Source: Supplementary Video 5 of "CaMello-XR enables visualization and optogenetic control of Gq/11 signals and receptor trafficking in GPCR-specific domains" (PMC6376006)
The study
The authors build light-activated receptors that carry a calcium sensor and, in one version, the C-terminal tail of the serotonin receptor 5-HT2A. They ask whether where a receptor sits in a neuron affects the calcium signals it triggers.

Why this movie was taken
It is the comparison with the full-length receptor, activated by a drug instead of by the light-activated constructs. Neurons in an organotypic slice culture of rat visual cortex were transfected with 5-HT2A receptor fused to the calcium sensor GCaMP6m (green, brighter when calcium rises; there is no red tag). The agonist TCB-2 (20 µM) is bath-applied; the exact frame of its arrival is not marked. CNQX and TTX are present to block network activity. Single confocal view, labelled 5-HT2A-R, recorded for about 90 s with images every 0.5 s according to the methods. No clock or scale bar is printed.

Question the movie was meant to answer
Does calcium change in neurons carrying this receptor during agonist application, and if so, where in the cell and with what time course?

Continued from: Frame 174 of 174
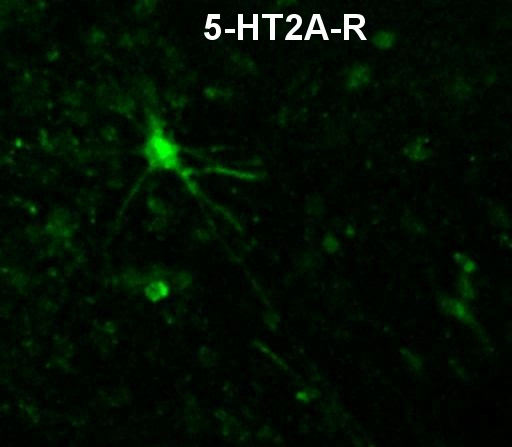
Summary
This neuron carries 5-HT2A fused to GCaMP6m, so the sensor reports calcium near the receptor. From other work, agonist-bound 5-HT2A activates Gq/11 and phospholipase Cβ, and the resulting IP3 releases calcium from the endoplasmic reticulum until pumps clear it. Taking 0.5 s per frame, calcium rose throughout the recording in local events of about two- to sevenfold, mostly lasting half a second to five seconds. From 0 to 23 s, stretches of the thick dendrite, the thin neurite's base, the distal segment, a short side process and a curved process of uncertain ownership fired at different times. After a brief lull and an isolated spot at about 28 s, the densest cluster ran from about 33 to 46 s, among side processes and the thick dendrite. Later events were scattered: the soma's upper process (47 to 55 s), the uppermost side process (62 s), a spot beside the soma and the thin neurite (67 s), the thick dendrite (72 to 74 s and 85 s), the soma's edge (82.5 s) and a side process (86 s). The distal segment instead stayed raised for 10 to 20 s at a time. The soma as a whole stayed level. Local IP3-driven release with recruitment of neighbouring channels is probable, but calcium entry was not excluded.

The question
The movie answers this partly. Calcium does change in this neuron: transients start within dendrites and fine processes, spread over short stretches within about 0.5 to 2 s, and usually fade within seconds. Frames 5 to 12, 33 to 38, 66 to 88, 124 and 169 to 174 show this best; frames 48 to 53 and 112 to 118 show real pauses. The soma shows no convincing response beyond one brief rise at its edge, although its centre is near the display ceiling, which could hide a small one. There is no onset that would mark TCB-2: events are under way from the start, and there is no drug-free baseline. In the companion movies of the light-activated receptors, by contrast, signal rises together across much of the neuron within the first 10 to 30 frames; in the version with the 5-HT2A tail it then gives way to isolated local transients like those here. Cultures of this type are spontaneously active without blockers [PMC11962018], so a baseline matters, although TTX and CNQX should remove most network activity. One neuron also cannot establish how typical this pattern is.

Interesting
1. Certain sites fire repeatedly. The thick dendrite's middle stretch fires near frames 5 to 12, 75, 148 and 169, starting at its outer end in some events and its middle in others, and a spot beside the soma fires at frames 56, 131, 134 and 163. Such sites may be rich in receptor, IP3 receptors or stores. Recurrence is nearly certain, its cause is not. Co-imaging a red receptor tag and an endoplasmic reticulum marker, then blocking IP3 receptors or emptying stores, would test this.

2. Events cluster in time across separate processes without a somatic rise, as at frames 66 to 94. A shared trigger, such as ambient transmitter or fluctuating IP3, is possible, but with so many events overall chance is a serious rival; confidence is low. Longer recordings before and after TCB-2, with 5-HT2A, mGluR or NMDA receptor blockers, could separate these.

3. Two neighbouring side processes stayed lit for very different times, about 5 s against 1 s above half their peak (frames 81 to 91 and 86 to 87), yet fell similarly fast at the end. Release or entry may persist longer in one. Confidence is high for the timing and low for the mechanism. Faster imaging with and without SERCA inhibition or external calcium would test it.

